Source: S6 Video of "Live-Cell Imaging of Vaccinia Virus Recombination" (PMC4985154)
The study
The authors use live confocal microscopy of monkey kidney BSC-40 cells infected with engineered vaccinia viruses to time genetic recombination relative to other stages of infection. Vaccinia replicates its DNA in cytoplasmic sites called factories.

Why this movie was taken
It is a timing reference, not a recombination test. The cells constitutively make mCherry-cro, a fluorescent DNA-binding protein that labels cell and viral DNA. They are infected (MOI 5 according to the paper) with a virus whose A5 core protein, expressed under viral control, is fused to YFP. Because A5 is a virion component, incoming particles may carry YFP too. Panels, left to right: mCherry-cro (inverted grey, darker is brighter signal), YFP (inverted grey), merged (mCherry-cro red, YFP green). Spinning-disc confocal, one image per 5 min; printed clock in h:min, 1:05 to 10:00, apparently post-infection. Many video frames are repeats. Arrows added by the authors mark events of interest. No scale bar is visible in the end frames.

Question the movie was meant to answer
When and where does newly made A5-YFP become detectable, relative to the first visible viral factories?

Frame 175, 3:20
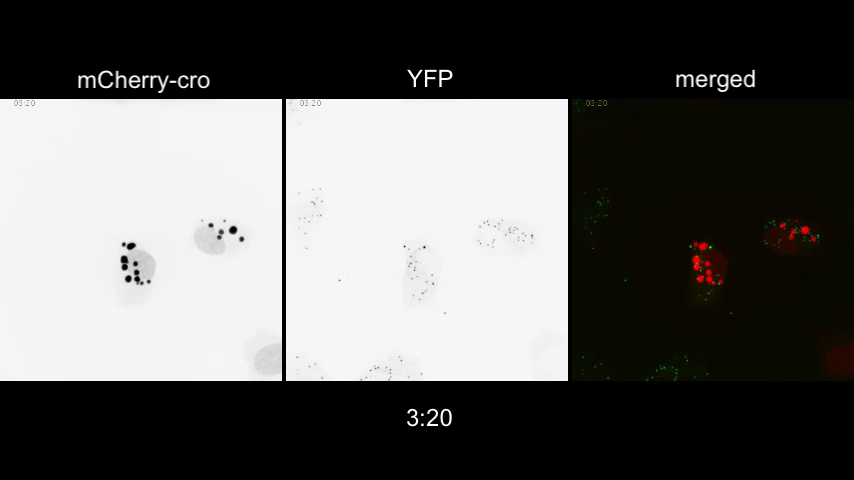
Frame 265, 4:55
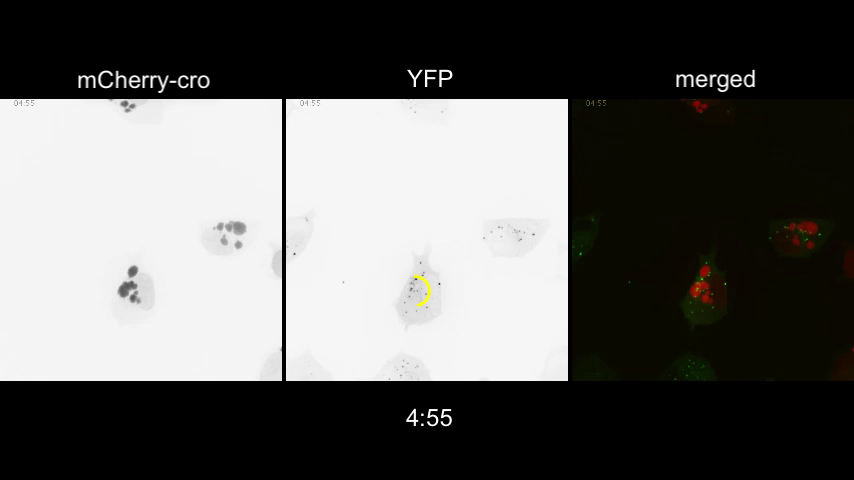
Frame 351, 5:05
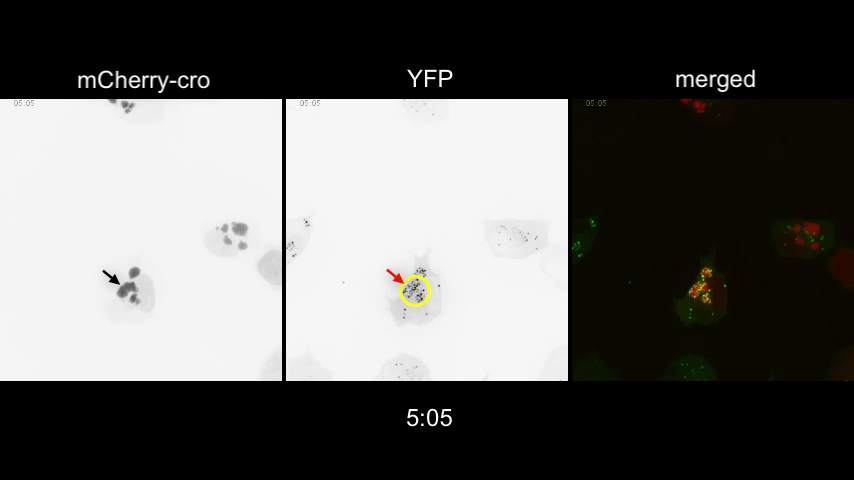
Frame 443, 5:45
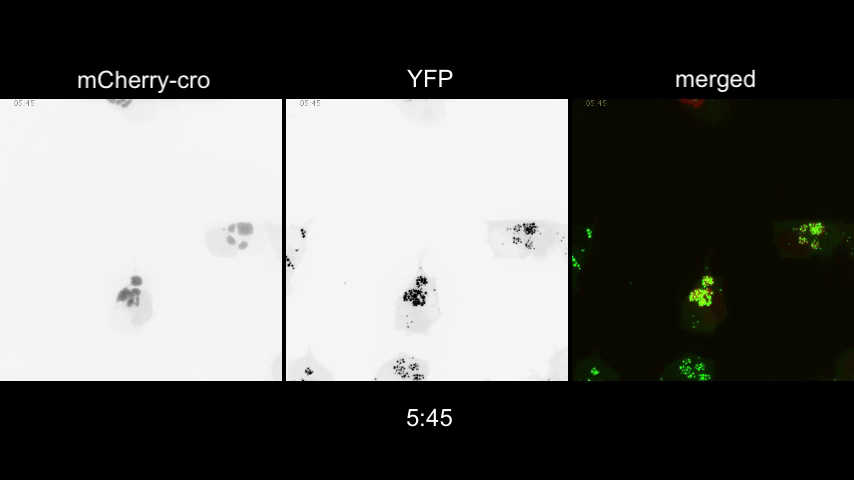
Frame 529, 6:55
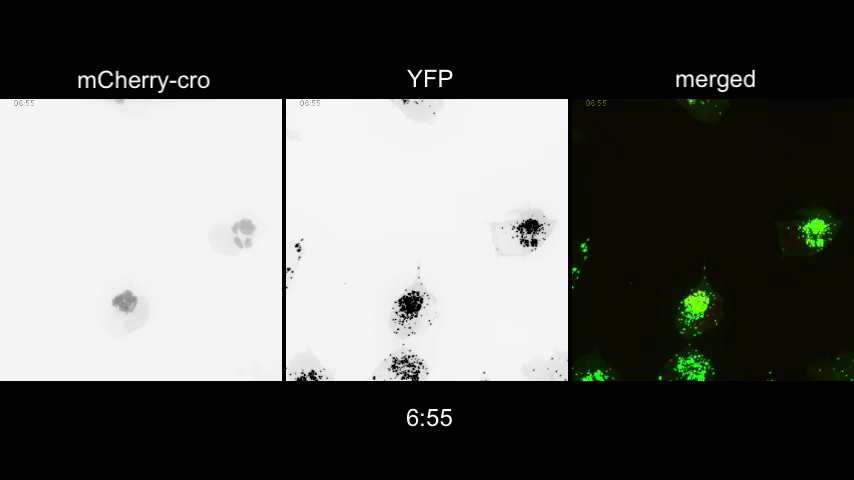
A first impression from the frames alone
A5 condenses at all separate factories of one cell within about one or two 5-min steps, although cells differ by about 35 min. Frames: at 5:00-5:05 dots appear together over the left cell's main cluster and its detached upper factory. At 5:35-5:45 they appear together over all the right cell's factories, large and small, while at 5:30 that cell still had only haze and scattered puncta. The lower cell gains several grouped clusters at once at 5:35-5:40. Inference: if each factory ran its own maturation clock, factories of different size and history should switch at different times. Synchrony within a cell but not between cells suggests a shared cytoplasmic trigger, such as a threshold of soluble A5 or of a limiting assembly factor, or a cell-wide phase transition. The notes describe how abrupt the switch is, but not what synchrony among factories implies.

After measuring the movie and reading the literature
Vaccinia factories in one cell switch on together
In the four cells of this movie where it could be scored, core-protein dots appeared over a cell's separate virus factories within about 5-10 minutes of each other, and the one pair of cells that could be compared differed mostly because one infection started about half an hour later.

The sighting is real, in 4 of 4 cells that could be scored; three others were cut off or had one cluster. In the left cell, dots over the main cluster and the detached upper factory rise together between 4:55 and 5:05. In the right cell four factories rise between 5:30 and 5:40, with interpolated onsets from 5:32.9 to 5:36.7. The left-edge and bottom cells, judged by eye, light separate clusters in one step.

Synchrony is not perfect. The largest right-cell factory is dotted at 5:35 while the lower-right one barely is. The left main cluster creeps up before its jump. In the cut-off top cell one region may lag by 20 minutes or more, and the bottom-right cell rises slowly. Focus and display artefacts do not explain the main effect, because cells in the same images switch at different times.

The tests that would identify the cause could not be run: faster imaging, factories founded far apart, or A5 mobility. What can be tested changes the first reader's argument. The 35-minute difference between the two measurable cells needs no late trigger: the right cell's DNA dots lag by 25-40 minutes, and Fig 6 already counts time from factory formation. That is one pair of cells.

Nor do the factories of one cell have very different histories. Right-cell founders start within 10-20 minutes depending on threshold. A5 onset spreads over about 4 minutes, which hints at something shared, but this is one cell, with different thresholds, 5-minute images and factories built by fusion. Independent clocks with similar starts remain possible.

Cytoplasmic YFP haze is 10-12 levels at the switch in both cells. That fits a shared pool but not specifically a threshold, since equal age predicts it too and the numbers are small.

In the I1-mCherry movie, scored factories also become red within about 5 minutes in 3 of 3 cells, with larger ones slightly ahead and one uncertain edge object later. I1-mCherry does not form dots there, so synchrony is not peculiar to A5 condensation.

The best reading is a nearly common infection clock plus mixing of viral proteins between factories; this is inferred. The authors already wrote that recombinant mCherry-cro 'showed up simultaneously in all the factories', though some proteins do not move freely. Later work classifies A5-YFP dots as virus particles. What is left is per-factory A5 timing in four cells, a modest addition, within a limited open-access search.

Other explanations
1) Independent factory clocks with near-equal starts. SEEN for it: founders start within 10-20 min; the largest and earliest right-cell factory leads; larger S5 factories lead by up to 5 min; between-cell lag in Fig 6 is narrow (about 3.8-4.7 h, read by eye). Against: the two later-founded right-cell factories catch up to within 2-3 min, in 1 cell. About 0.3; not excluded.

2) Soluble A5 threshold or condensation. For: similar haze at the switch (2 of 2 cells). Against: I1-mCherry shows synchrony without dots (3 of 3 cells); equal age also predicts equal haze. About 0.1, inside the shared-pool reading. Untested.

3) A shared limiting assembly factor or membrane step. Plausible and untested; about 0.25, inside the shared-pool reading.

4) Focus shift. Against: cells in the same images switch at different times, red outlines are unchanged, dots keep brightening for 20-30 min. Below 0.03.

5) Display threshold or saturation. Background is constant. It may explain why large factories look earlier, but not the common onset. Below 0.05 for the main effect.

6) Bleed-through. Factories are strongly red for hours without YFP dots. Below 0.01.

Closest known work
Nearest: PMC4985154 (source, opened). Same: simultaneous signal in all factories of a cell, stated for recombinant mCherry-cro; A5 lag per cell plotted. Left as new: only the per-factory A5 timing in 4 cells and its comparison with founder times in 1 cell.

PMC6964908 (2020 follow-up, opened, passages read): same A5-YFP virus; fixed-cell dots classified as immature, mature or wrapped particles, immature ones in DAPI-stained factory regions. No live per-factory synchrony in the passages read.

PMC11347022 (Howell 2024, opened, passages read): single-cell timing of early and post-replicative (YFP-A3) expression; start time varies between cells and with dose. Whole-cell signal, no separate factories.

PMC2084088 (remembered as work on transcription and translation in factories): not in the open collection, not read, so it could already cover part of this.

PMC12633886 (H5 condensates; abstract only): phase separation in factory assembly, not A5.

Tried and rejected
Automatic backward tracking lost small founders, so founders were placed by eye and measured. Static masks on the moving left-edge cell gave an apparent 10-min lag between clusters; the montage shows both at 5:05. The similar lag in the cut-off top cell could not be settled either way. The left lower factory's interpolated onset was dropped because its baseline came after onset. In S5 the edge object at (131,390) stays near 2 levels until 6:15 and reaches 9 at 6:20; it is small, at the frame edge, and of uncertain cell, so it is reported as a possible exception. The upper S5 left-cell factory was traced only from 5:05, so its onset rests on the montage. Two traces merged at 6:25. A check returned nothing and was repeated in lighter form.

